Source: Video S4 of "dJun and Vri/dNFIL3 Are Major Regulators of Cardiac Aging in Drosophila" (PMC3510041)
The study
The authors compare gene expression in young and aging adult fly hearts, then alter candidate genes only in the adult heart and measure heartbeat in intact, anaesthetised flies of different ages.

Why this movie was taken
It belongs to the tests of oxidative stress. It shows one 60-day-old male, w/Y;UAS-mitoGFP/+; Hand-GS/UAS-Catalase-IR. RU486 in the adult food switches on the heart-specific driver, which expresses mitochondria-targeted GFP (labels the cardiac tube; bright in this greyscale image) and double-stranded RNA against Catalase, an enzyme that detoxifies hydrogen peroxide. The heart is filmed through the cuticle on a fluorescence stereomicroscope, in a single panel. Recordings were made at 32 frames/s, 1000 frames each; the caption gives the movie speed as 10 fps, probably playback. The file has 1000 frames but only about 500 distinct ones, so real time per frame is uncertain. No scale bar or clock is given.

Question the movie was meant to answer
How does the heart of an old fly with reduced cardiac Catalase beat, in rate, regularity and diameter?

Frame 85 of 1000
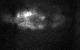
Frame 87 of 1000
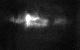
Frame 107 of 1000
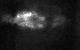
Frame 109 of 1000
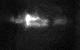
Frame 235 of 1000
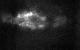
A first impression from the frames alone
Long rests seem to be followed by prolonged or doubled contractions, and short rests by brief beats. The heart's long diastoles are followed by long spells: the rest at 59-85 by the doublet at 87-97, 121-143 by the doublet from 145 to 157, 219-239 by the run at 243-263, and 921-939 by contraction from 941 to about 953. Fuller rests before 405, 431 and 571 were also followed by double peaks. The brief beats at 277, 587, 893 and 981 come after short reopenings. The notes treat pauses and doublets as two separate disturbances, but they may be one: a longer rest could lengthen the next action potential or load more calcium, allowing an early afterdepolarization. Pause-dependent afterdepolarizations are known in mammalian hearts with weak repolarization. The pairing comes from the recorded timings and was not tested over all beats. The ion-channel explanation and any role for peroxide are guesses.

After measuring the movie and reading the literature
Longer rests precede longer squeezes in one heart
In one old fly heart with Catalase knocked down, 9 of the 10 longest rests were followed by a longer-than-usual contracted spell, against 17 of 40 shorter rests; five comparison movies do not show this, and the cause was not tested.

Three tests that a cellular explanation needs could not be run: voltage recording, imposed pauses, and a second Catalase-knockdown fly. Two that could be run went against the first reader's mechanism. Doublets followed 6 of 10 long rests and 10 of 40 shorter ones, but among contractions of equal length this excess disappears (p 0.50). And the time to the first small reopening hardly depends on rest (rho 0.13 to 0.33 by size of reopening).

What is seen is narrower. This heart rests open for unequal times, closes abruptly and reopens slowly. Over all 50 cycles a longer rest was followed by a longer contracted spell (rho 0.56): 9 of the 10 longest rests, against 17 of 40 others, were followed by spells of at least five distinct frames, about 0.3 s (frame time inferred). The link runs one way, since contraction length does not predict the next rest (rho -0.08), it appears in both halves, and surrogate traces rarely reach it. It is not strict. The long rest before frame 339 gave a brief single beat, and the brief beats at 277 and 893 followed ordinary rests. It also fades when near-complete reopening is required to end a spell, and when chamber width is used with high thresholds.

I favour ordinary recovery, at about 0.4: muscle that has rested longer, and refilled more, stays contracted longer. Dependence of action potential duration on the previous diastolic interval is established in mammals. But the nearly constant time to first reopening suggests that extra activity prolongs some spells, either fused ordinary beats or afterdepolarizations, and images of the run at 243-263 show partial reopenings. These cannot be told apart here.

None of five other movies shows the trend; in the 60-day control 8 of 8 long rests were followed by a one-frame contraction. Those hearts contract within one to two and a half distinct frames, so this comparison is weak, with one fly per condition. Catalase dependence is untested.

The parts of the paper I read give period, arrhythmicity and diameter, not rest-contraction pairs. Its Catalase-knockdown M-mode looks mixed: brief waists beside short reopenings, but a short waist after the longest rest. The nearest opened paper reports two-peaked action potentials and bursts in fly potassium-channel mutants, without beat-wise pairing in the passages read. What remains is a modest beat-wise trend in one heart. The deciding first step is the same measurement at full frame rate over the authors' ten 60-day knockdown recordings and controls.

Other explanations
1. Extra closely spaced, partly fused ordinary beats (pacemaker or nerve bursts) after a silence, about 0.25. For: first reopening time nearly constant, runs such as 243-263, long rests between runs of beats in the M-modes. Against: single-peak spells also lengthen; no link from contraction to next rest or next contraction.
2. Pause-dependent early afterdepolarizations, about 0.15. For: same first-reopening result; two-peaked action potentials in fly sei mutants; H2O2 gives EADs in slowly paced rabbit cells. Against: doublet excess not independent of length (p 0.50), long rest 319 gave one brief beat, no voltage. The movie cannot separate 1 from 2.
3. Threshold, fusion or drift artefact, about 0.2. For: effect gone at opening threshold 0.75 and in width at 0.6 or above. Against: survives time correction (0.45-0.61 for PC1), one direction, surrogates, same code gives no positive trend in five movies.

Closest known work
Nearest: PMC5459509 (opened, passages), Drosophila sei/hERG and KCNQ mutants: longer diastolic and systolic intervals, bursts, two-peaked action potentials attributed to EADs. Left as new: a within-heart relation between each rest and the next contraction; no such pairing in the passages read.
PMC5362267 (opened, passages): intact flies; ageing lengthens systole then diastole; sandman mutants hold persistent Ca2+-dependent systole. No beat-wise pairing in passages read.
PMC4887808 (opened, passages): restitution, i.e. dependence of action potential duration on the previous diastolic interval, in mouse; electrical, not mechanical.
PMC5412274 (opened, passages): H2O2 prolongs action potentials and causes EADs in rabbit cells.
PMC3789689 (opened, passages): fly SERCA; nothing on rest dependence returned.
PMC12320974, PMC4989149 (not opened). Searches for beat-wise restitution in fly hearts (20, 27, 36) listed none.

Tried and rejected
Doublets as a separate effect of rest: not supported within equal lengths (p 0.50). Slow drift (time-corrected 0.45-0.61 for PC1; width 0.16-0.48). Few long rests only (0.33 for rests <=6). Generic threshold statistics (surrogates; time-reversed -0.07 to 0.17). Deeper contraction after long rests (rho with depth -0.09). Long-short alternation (-0.02). A lengthened first twitch: weak, only at the largest rise (0.33). Checks.

